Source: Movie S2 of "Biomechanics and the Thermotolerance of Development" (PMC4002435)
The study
The authors ask how temperature, within the range that permits normal development, relates to the mechanics of Xenopus laevis gastrulation. They measure tissue viscoelasticity, electrically induced contractions, timing of tissue movements and F-actin dynamics.

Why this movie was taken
It compares F-actin in the basal cortex of deep ectodermal cells from gastrula-stage embryos at two temperatures. Embryos were injected at the 1-cell stage with mRNA for moe-GFP (the actin-binding domain of moesin coupled to EGFP), which labels F-actin. Animal cap ectoderm was cut out and gently pressed under a coverslip fragment so that the basolateral surface of the deep cells faces fibronectin-coated glass. Left panel: 16°C; right panel: 26°C. Same confocal settings and magnification. The display is greyscale and appears inverted (darker = more signal). One frame every 10 s; the printed clock runs from 0:00 to 19:10 (min:s). Scale bar 10 µm. The sequences fade at times because of thermal drift in focus, corrected by hand during recording; this is not biological.

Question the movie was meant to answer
How does cortical F-actin look and behave over time at each temperature, and do the two differ?

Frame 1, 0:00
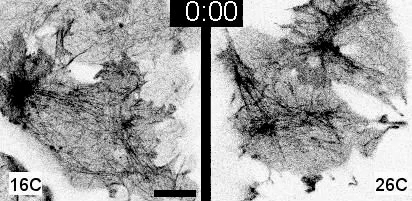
Deep ectodermal cells of the gastrula animal cap are pressed against fibronectin, which they normally meet as matrix on the blastocoel roof, so we are looking at the actin cortex on their basal side. In such cortices, filaments are continually nucleated, crosslinked and disassembled, while myosin II, unlabelled here, pulls them into contractile bundles and foci. Integrin adhesions and cell-cell junctions pass that tension on to the tissue. Moe-GFP reports where F-actin is, not how much force it bears. The experiment asks whether ten degrees, within the range of normal development, alters this network's form or its pace; warmth could speed both assembly and motor activity.

At this moment the cortex has the same basic organization at both temperatures: a fine filament mesh with thicker bundles converging on F-actin-rich foci. At 16°C, cables fan from one very dense focus across the neighbouring cortex; at 26°C, bundles radiate from at least two foci. These arrays are probably actomyosin gatherings under tension, though dense adhesion sites could look similar. Cells at both temperatures also have ragged, spiky margins, suggesting lamellar and filopodial protrusions or retraction fibres, beside gaps where no cortex meets the glass. One frame cannot reveal turnover, so any temperature effect on rate remains open.

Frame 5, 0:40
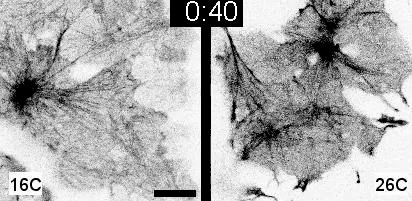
Over forty seconds the cortex at both temperatures reorganizes from broad mesh into fewer, tighter arrays, as expected if myosin gathers and aligns filaments while others disassemble. At 16°C the dense focus becomes more compact, its cables straighten into a radial fan, and a splayed tuft nearby merges into one curved cable. Meanwhile the second focus and its oblique bundle loosen step by step into faint strands. The whole 16°C field pales by about a quarter over this time, probably from focus drift, which exaggerates the compaction; the second focus fades more than the surrounding mesh, so local turnover probably contributes there.

At 26°C the upper focus also condenses, and the loose bundles along one side resolve into a few thin cables. The ragged margins there smooth into arcs held between F-actin-rich points, suggesting tension between adhesions as protrusions withdraw. This coalescence favours contractile gathering over static adhesion sites for the main foci. Remodelling takes tens of seconds in both, so no clear difference in pace is evident yet.

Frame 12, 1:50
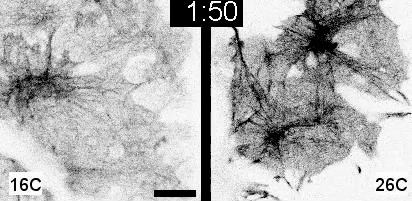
The two cortices now differ: the main contractile array spreads at 16°C, while at 26°C it holds together. At 16°C the compact focus loosens and, by 1:20, has opened into a broad patch of short, splayed bundles, which then draws out into a fainter band. The whole field is paler at 1:50, probably from focus drift, but the spreading began while the fine mesh was still sharp. F-actin is therefore redistributed along the array rather than simply lost, as relaxing contraction or crosslink turnover would allow. This strengthens the case for a transient gathering over a fixed adhesion.

At 26°C the upper focus stays dense, and thin cables increasingly link it to the lower network, probably spreading tension across the cortex. The side fan draws together into fewer, thicker cables, and a gap beside the upper focus widens. The lower foci fade and return along with the fine mesh, so I would not call that a pulse. One array per temperature cannot show that warmth stabilizes foci.

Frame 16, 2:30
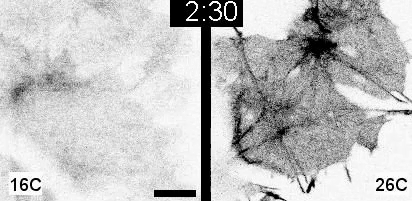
At 26°C the cortex seems to trade interior bundles for F-actin at its edge, but most of this is probably a change of plane. The lower focus shrinks from a broad aster to a small knot, its side cable thins almost to nothing, and the strands linking the two foci disappear. Over the same half minute the margin bundles and spikes become denser while the fine mesh between them smooths out. The same pairing occurred at 1:20 to 1:40, when the lower foci paled and then returned, so the optical section has probably moved closer to the glass, where the adhesive margin lies. Disassembly of the lower focus is therefore unproven. The knot's thin cables run to a corner where bundles converge, probably an adhesion. The upper focus stays dense; its fan toward the free edge fades as that edge smooths into an arc, perhaps for the same reason.

At 16°C the whole cortex blurs together, so its fading says little about turnover. The band's outer end does darken late against that trend, possibly a renewed gathering. Turnover rates therefore cannot be compared here.

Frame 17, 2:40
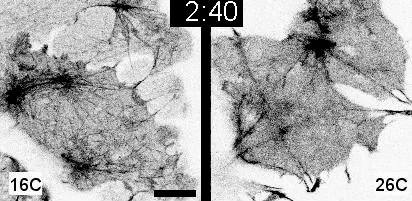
The 16°C cortex did not assemble these arrays in ten seconds. Refocusing brings the entire basal network back at once, so what it shows is the net result of remodelling since focus was lost. The earlier band is now two dense F-actin foci joined by curved, nearly parallel cables, with the denser focus at the band's outer end. This supports the renewed gathering suspected at 2:30, and shows that F-actin stayed or regathered along the same line as the loosened array. Cables lined up between two foci are what myosin pulling between them would produce, though the motor is unseen. A separate focus near the lower margin and a fan in the neighbouring cell show that cold cortex also sustains several arrays, with a fine filament mesh between them.

At 26°C the upper focus and margin bundles persist. The lower knot's cables grow fainter, but the nearby mesh softens too, so further disassembly is uncertain.

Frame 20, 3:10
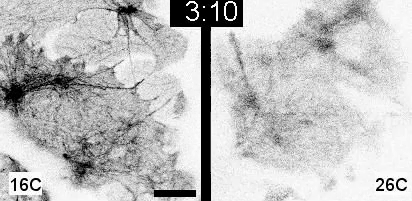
At 16°C the cortex keeps its two linked foci for another thirty seconds while shifting how they connect to the margin, so a lasting array can rearrange its cables. The cable from the inner focus to the cell's corner thickens and straightens as the F-actin arc that continued from that corner around the neighbouring gap disappears, leaving a short spur. This suggests lost or released anchorage and a redirected load. More bundles now run from the outer focus into the ragged margin, while the neighbouring cell's fan tightens into fewer, sharper cables, probably by myosin-driven bundling.

At 26°C the abrupt change at 3:00 is a shift of focal plane: margin spikes vanish just as a straight cable, perhaps at a cell boundary, sharpens and a broader lower network reappears; by 3:10 everything fades. Spikes and interior bundles therefore come into focus at somewhat different heights, which fits a plane change as the cause of the 2:30 losses and leaves disassembly of the lower focus unproven.

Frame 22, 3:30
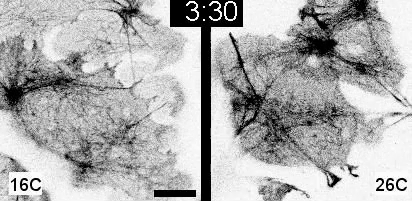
At 16°C the cell starts to protrude beside its contractile array, which holds together. A patch of fine, dense F-actin mesh on the margin next to the inner focus at 3:20 becomes a small ragged lobe by 3:30, probably pushed out by branched actin assembly. Both linked foci and the cable to the cell's corner persist; the inner focus pales only about 5 percent over these ten seconds, little more than the surrounding mesh, so it is at most loosening slowly. Short bundles also thicken along an oblique line in the cell's interior while the rest of the field keeps its density, so filaments are collecting there.

Refocusing at 3:20 restores the 26°C cortex: the upper focus has persisted, and a side node now joins the straight cable, short struts to the corner and a broad lower network. By 3:30 the arched interior bundles look flatter, but the margin spikes sharpen in the same ten seconds, so a further shift of plane could produce this as well as realignment. Spikes and interior bundles are nonetheless visible together, so the difference in height between them is small.

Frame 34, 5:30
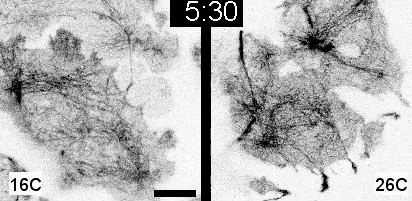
Both cortices now run a complete pulse of F-actin gathering and dispersal, resembling the punctuated actomyosin contractions imaged on the basal cortex of other Xenopus gastrula cells (PMC6171965). At 16°C, short bundles in the cell's interior form an aster by 3:50, compact by 4:10 and loosen after 4:50 into strands toward the lower margin. At 26°C, a new focus appears by 4:10, peaks near 4:50 with cables to the side node, and dissolves into arched mesh by 5:30. Each lasts about a minute at half height and 80 to 100 seconds in all, so this pair shows no clear temperature effect on duration. Myosin probably compacts the filaments before disassembly or relaxation releases them; in that earlier work it joined asters after F-actin began to accumulate, so local assembly may start them.

Older foci last longer but change shape: the cold outer focus stretches along its margin, its inner partner loosens into parallel cables by about 4:20, and the warm upper focus loosens, then regathers. The cold cell's dense-meshed lobe grows into a gap, probably as a lamellipodium. At 26°C, a contact gap opens below the upper focus and the side tethers break up, consistent with failed anchorage under tension.

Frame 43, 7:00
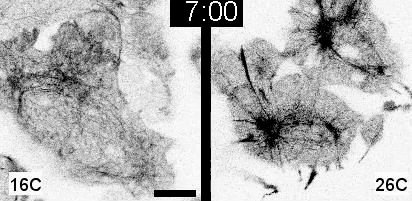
At 16°C the cell spreads. The dense-meshed lobe from 5:30 widens steadily, advancing its leading side by roughly 8 µm; its front passes into the territory of the neighbouring cell's fan by 6:30, and it ends against a smooth F-actin arc. The continuous growth and fine mesh support a lamellipodium, probably driven by branched (Arp2/3) assembly rather than contraction. Meanwhile the neighbour's fan dissolves, and the lower-margin focus, dense at 5:40, disperses. The old outer focus splays while F-actin regathers at the lobe's base, perhaps where lamellipodial filaments feed into myosin bundles. The whole field pales around 6:20, so exact timing there is unreliable.

At 26°C the lower cortex disperses by 6:00, starts gathering near the side node by 6:20, and by 7:00 is a dense aster joined by a broad band to a second gathering near the site of the 4:50 focus. At 6:40 and 6:50 the margin spikes sharpen as the mesh vanishes, so that dip is probably a plane closer to the glass. The aster lies about 14 µm from the 4:50 focus, so it is a new gathering rather than the same site pulsing again. The upper focus persists and enlarges, while the long side cable shortens from its outer end, probably as an anchorage yields.

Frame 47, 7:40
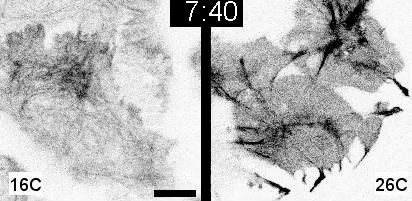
At 26°C the lower aster dims, but how far it really disperses is uncertain. Still dense at 7:10, it loosens by 7:20 and leaves only short bundles at the side margin by 7:40, while the arched band and its far gathering stay denser. Over the same time the fine mesh pales and the margin spikes thicken, the combination expected of a plane closer to the glass. Meanwhile the persistent upper focus breaks into several thick cables. One is faint at 7:20 but dense and tapered by 7:30, pointing to the contact with the lower cell, probably anchored at a junction or adhesion; the pull there may be growing, though the lower plane could also bring it into view.

At 16°C, spreading gives way to gathering. The lobe's front draws back and turns jagged, its boundary arc fades, and F-actin condenses at its base into a tapered focus by 7:40. The base darkens while the rest stays pale, so contraction probably now outweighs protrusion.

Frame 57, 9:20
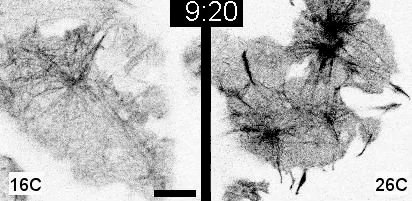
Both cortices hold contractile asters for more than a minute. At 16°C the lobe-base focus tightens by 8:30, then recruits straight cables to the spiky margin and a fan of long strands across the cell. It still holds at 9:20, 100 seconds after it formed. The convergence suggests myosin pulling against adhesions, while a small fine-meshed protrusion farther along the same margin suggests local actin assembly continues.

At 26°C the lower aster is back by 8:00 and is dense at 9:20, through brief losses of focus at 8:40 and 9:00 to 9:10. Because margin spikes lost sharpness as it reappeared, it probably persisted through 7:40 while the plane moved. The upper array broadens into dense clumps, draws out cables toward the outer margin by 8:30, then becomes a multi-armed aster with two closely joined centres. Below it, the contact gap's inner end rounds against an F-actin strand, consistent with tension. Aster lifetimes overlap at the two temperatures.

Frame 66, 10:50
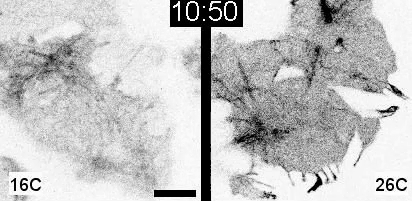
Both cortices take apart their asters of 9:20 piece by piece. At 26°C the two centres of the upper array separate by 9:40, and the one nearer the contact gap loses most of its arms by 10:00 while the surrounding mesh is still sharp, so release or disassembly is likely. It leaves a compact F-actin knot, which persists, and one thick cable that shortens to a bundle beside the gap by 10:30. A thin strand runs on from that cable into the lower cell until about 10:20. The other centre, toward the far end of the cell, pales and then becomes dense again, so it survives. The gap's rim smooths into an arc as the arms vanish, perhaps because the cell edges round up or re-spread once the pull weakens.

The lower warm aster stays dense until 10:20. Its later shrinkage toward the side margin is ambiguous: interior mesh vanishes as margin spikes sharpen, suggesting a plane closer to the glass.

At 16°C the lobe-base focus loosens by 9:40, but its fan of strands still converges there at 10:10 and fades by 10:30. F-actin gathers nearer the spiky margin from about 9:50 into a node that is densest at 10:40, despite the paler field. Contraction has probably changed site rather than stopped.

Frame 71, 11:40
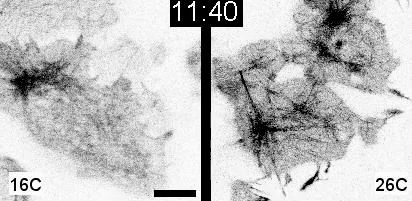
At 16°C the cortex moves its contractile centre along an existing band, while at 26°C it keeps its lower aster and builds new gatherings around it. In the cold cell, F-actin at the node near the spiky margin stops dominating by 11:10 as the band's outer end thickens, becoming a dense focus by 11:30 with the band tapering back from it. Refocusing at 11:30 exaggerates the jump, but the shift began in the paler field, so filaments were probably drawn along the band by myosin or assembled at its end.

The warm lower aster and straight cable return within ten seconds at 11:00 as margin spikes thin, so they had persisted outside the plane. With the plane then steadier, a second interior focus sharpens by 11:10, and cables between it and the aster align by 11:30. A thin strand also runs from this focus past the end of the contact gap into the upper cell, perhaps carrying tension across the contact. Beside the F-actin knot, another focus grows and sends cables outward by 11:40. Both cortices therefore regather within about thirty seconds.

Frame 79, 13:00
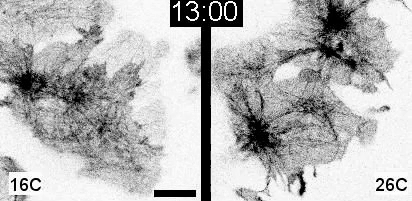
Both cortices build a second generation of foci, and the cold cell protrudes while it contracts. At 16°C the outer focus rounds up by 12:10 as its band thins, then a new focus gathers farther inward along the same line, from loose bundles at 12:30 to a small aster by 13:00, and a weaker star forms nearer the cell's centre. Refocusing darkens the whole cell over this time, but the local convergence suggests myosin is gathering filaments there too. Jagged, fine-meshed lobes, already budding at 12:00, advance into the adjoining gap before most of that darkening, so actin assembly probably drives them.

At 26°C the focus beside the F-actin knot tightens by 12:10, while margin spikes are still sharp. A ragged tuft at its end of the contact gap then becomes a long curved cable along the gap's edge, probably aligned by tension. The lower aster loses its long straight cable and becomes a dense star by 12:50; fading spikes suggest a plane farther from the glass, exaggerating that gain. Regathering again takes tens of seconds at both temperatures.

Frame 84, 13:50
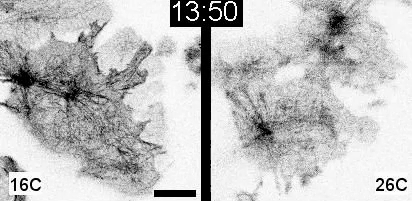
The cold cortex tightens its two foci into one tensed array, and the warm cortex aligns a loose gathering into a cable. At 16°C the inner focus from 13:00 condenses by 13:20. By 13:50 nearly straight cables tie it to the outer focus and fan toward the protruding margin, as expected if myosin pulls between anchored ends. Refocusing sharpens these cables, but the margin also changes shape: one lobe extends about 5 µm in 50 seconds into a bundled finger while the edge between it and its neighbour hollows out. Actin assembly probably drives the tip, with tension drawing in the edge between.

At 26°C the interior clump beside the lower aster spreads by 13:30 into a thin arched cable running from the aster, probably by filament alignment. The curved cable along the contact gap weakens as the field pales at 13:10 to 13:20 and only partly recovers with the mesh at 13:30, so whether it released any load is uncertain; the gap itself keeps its size. The lower aster persists to 13:40; the general fading at 13:50 is focal. Remodelling again takes about 20 to 40 seconds at either temperature.

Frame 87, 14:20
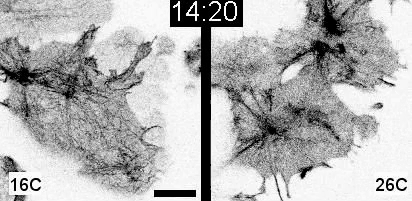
At 16°C the cortex redirects its pull from the fan it held at 13:50 toward its protrusions. The outer focus stays dense, but the inner one shrinks as its straight cables give way to oblique bundles running up into the nearer finger. The spiky edge between that finger and the outer focus smooths into an arc, as tension would produce. The longer finger narrows and tapers into a fine tip spike, probably by bundling as its fine-meshed sheet withdraws. F-actin also gathers near the far lower margin.

At 26°C refocusing at 14:00 shows that the upper foci and lower aster persisted. The cable along the contact gap is dense again, so its weakness at 13:30 was at least partly focal. By 14:20 it bends closely around the gap, which shrinks from about 12 to 6 µm² within twenty seconds, perhaps as the cable tightens and a cell edge advances. The upper focus becomes elongated with thick arms. The lower aster and arched cable thin by 14:20, but sharper margin spikes suggest a plane closer to the glass, so their disassembly is uncertain.

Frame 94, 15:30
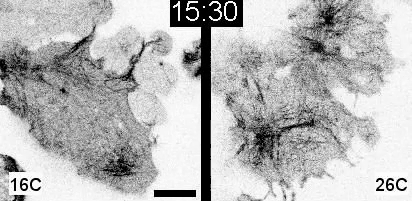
At both temperatures the cortex redistributes its tension, and the warm cells narrow the gap at their contact. At 16°C the outer focus loosens into strands by 15:10 and the inner one shrinks to a dot, while loose bundles at the far lower margin condense into an aster by 15:00. That local gain, as the interior mesh blurs, suggests myosin-driven gathering. Both fingers lose their fine-meshed sheets and narrow to F-actin-rich cables, so bundling or contraction now probably outweighs assembly there. The smooth, F-actin-poor lobes beside them become clearer; one holds its own small F-actin star by 14:50, so it has a cortex and may be a neighbouring cell's protrusion or a maturing bleb.

At 26°C the arched cable gathers into a focus by 15:00, then a straight cable ties it to the lower aster, consistent with pulling between two foci. The contact gap shrinks to about 2 µm² by 14:50, while focus is steady, as a thin F-actin-poor sheet fills its inner end between two arms of the upper focus, and is a slit by 15:10. Fading spikes make the upper foci's later loosening uncertain.

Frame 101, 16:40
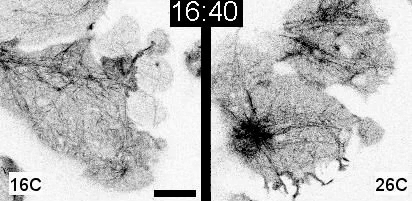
At 26°C the lower cortex consolidates into one dense F-actin aster, while the 16°C cortex loosens and builds new protrusive actin. The warm cable's far focus is lost by 16:00, leaving a wedge at the aster. The side tethers thin by 16:20, then the aster rounds up and grows, trailing thin arched strands. It gains area up to 16:40 while the surrounding mesh pales, so focus alone is unlikely to explain it; myosin has probably reeled filaments inward. The lower edge hollows between its spikes, consistent with inward pull against adhesions. The upper foci peak by 16:00 and spread into oblique bundles, and the contact gap reopens from a slit at 15:50 to about 8 µm² by 16:20, so its narrowing was temporary.

At 16°C refocusing at 15:40 reveals long strands where the outer focus was. The far-margin aster is now a loose patch, with only a small star by 16:40, so its earlier density may have been partly focal. The nearer finger retracts by 15:50, leaving an F-actin dot that may be a remnant of its attachment. At the longer finger's base, a small F-actin-rich lobe present by 15:50 widens steadily to 16:40, probably by branched assembly, so protrusion has resumed there.

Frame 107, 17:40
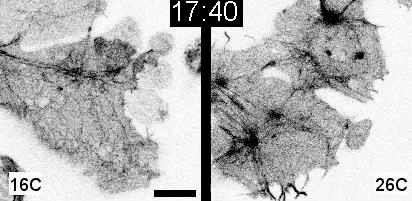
At 16°C the cortex protrudes and bundles side by side. The F-actin-rich lobe at the longer finger's base advances several micrometres into the area of the pale lobe beside it, keeping a dense, mottled mesh as expected of branched assembly. Behind it, from 17:10, oblique bundles resolve into a long, nearly straight cable between the cell's corner and the lobe base, probably as myosin aligns filaments that anchor or brace the protrusion. The far-margin star disperses.

At 26°C the lower cortex adds a second centre beside its aster. Refocusing at 17:10 reveals a broad F-actin cloud there, which condenses into a separate small focus by 17:40 while the arched strands fade and the aster shrinks without dispersing. Straight cables now tie the aster to the side margin and node, suggesting that load is shared among anchorages. The plane nearer the glass, with its sharper spikes, exaggerates the aster's loss, but the new focus tightens after that shift. The upper cell likewise holds a large multi-armed focus and two compact knots. Condensation again takes about 30 seconds in both.

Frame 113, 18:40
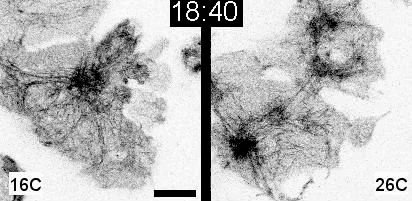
At 16°C the cortex pulls its long cable into a large contractile aster while still protruding beside it. F-actin gathers midway along the cable by 18:00. The cable's outer segment then collapses into a second clump by 18:20, and the two merge by 18:40, with several cables running to the corner and strands fanning across the cell. Convergence from both sides suggests myosin reeling filaments inward, though sharper focus may add contrast. The mottled lobe meanwhile elongates into the gap until about 18:30, narrowing as its front turns jagged, so assembly probably continues under growing tension. The longer finger shrinks toward its F-actin-rich base.

At 26°C the lower aster splits into clumps by 18:00, then regathers into a dense, compact aster. F-actin in the upper cell collects by 18:00 into a ring around a pale centre, while its two knots are still sharp, so the ring is a real rearrangement; the knots and thick arms fade only by 18:40 with the margin spikes, so their loss is uncertain. By 18:20 a thin cable links the lower cell's second focus to this ring. F-actin features slide past one another at about 2 µm/min at both temperatures here.

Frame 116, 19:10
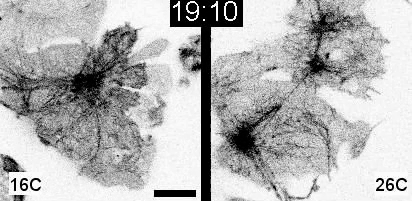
At 26°C both warm cells draw loose F-actin into tensed, straight arrays. The broad clump beside the lower aster narrows by 18:50, then becomes a thick, tapered bundle on the aster by 19:00. The thin cable seen since 18:20 runs on in line with it to the upper cell, so probably both arrays pull on a shared junction. In the upper cell the ring has resolved by 18:50 into two foci joined by a straight cable, which last to the end. One knot reappears within ten seconds at 18:50 as margin spikes sharpen, so its earlier loss was largely focal; the other does not return.

At 16°C the aster stays dense while the longer finger's base flattens into a broad, striated lobe and the gap below it narrows to a slit, probably by actin assembly between anchoring bundles. The F-actin-poor lobes also look larger, though a plane nearer the glass could reveal them.

Both cortices end with similar asters, cables and protrusions, rebuilt over tens of seconds. One field per temperature, with drifting focus, limits any comparison of rates.

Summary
The basal cortex of these deep ectodermal cells is an F-actin mesh that repeatedly gathers into foci and cables, then loosens. Unlabelled myosin II probably does much of the gathering, with adhesions and junctions resisting it. Both cortices start with mesh, bundles and dense foci (0:00). Between 3:50 and 5:30, each forms and disperses a focus that lasts about a minute at half height. Other foci last for minutes: at 26°C the upper foci and lower aster keep returning, and several apparent losses (2:10 to 2:50, 6:40, 7:40, 10:50) coincide with the focal plane moving toward the glass.

The 16°C cell also protrudes. A meshed lobe starts at 3:20, spreads until 7:00, then draws back as F-actin gathers at its base, forming a fan-like aster by 9:20. Lobes and fingers extend from about 12:00 to 14:20, then narrow or retract; new lobes grow from 15:40. By 18:40 a long cable has collapsed into a large aster. At 26°C a contact gap opens from 4:30, shrinks to a slit between 14:00 and 15:10, and reopens by 16:20. The lower aster ends with a tapered cable, and an F-actin ring in the upper cell resolves into two linked foci (18:00 to 19:10).

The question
The movie answers this partly. Cortical F-actin has the same organization at 16°C and 26°C: fine mesh, foci, asters, cables and spiky or lobed margins (0:00, 9:20, 14:20, 19:10). Both gather foci within about 20 to 40 seconds, and the paired pulses at 3:50 to 5:30 last similarly long. The fine network, however, changes faster when warm in this pair. In stretches of steadier focus, the pattern's frame-to-frame correlation halves in about 28 s at 26°C and 37 s at 16°C, and features slide past one another at about 2.1 against 1.5 µm/min. Five cold stretches are slower than every warm one; the last (17:40 to 18:50), when the large aster forms, runs at the warm pace. So form looks temperature-independent and pace modestly faster at 26°C, but with one field per temperature, 10 s sampling and more frequent focal shifts at 26°C, variation between cells or imaging could account for some or all of it. The cold cell's larger protrusions could also be individual variation. Force was not measured.

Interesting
1. Foci recur near earlier sites: the warm upper foci and lower aster, and the cold foci along one line. In earlier work, asters in Xenopus could be stable at bundled matrix, and in simulations tethered motors drew asters to themselves (PMC6171965), so adhesions or local Rho activity might hold a site here. I am moderately sure of the recurrence, less of its cause. Co-image myosin II, paxillin and a Rho sensor, with focus locked.

2. In the cold cell, protrusion and contraction alternate or adjoin: the lobe draws back as its base condenses (7:00 to 7:40), and lobes grow beside an aster (18:00 to 19:10). They may compete for actin or be mechanically coupled. I am fairly sure of the sequence, unsure of the link. Inhibit Arp2/3 or myosin separately and add a membrane marker, which would also identify the F-actin-poor lobes.

3. A thin warm cable links a focus in the lower cell with F-actin in the upper cell at 11:00 to 11:30 and again from 18:20 to 19:10, perhaps transmitting tension through a shared junction. This is tentative. Label C-cadherin, cut the cable by laser and measure recoil in both cells.

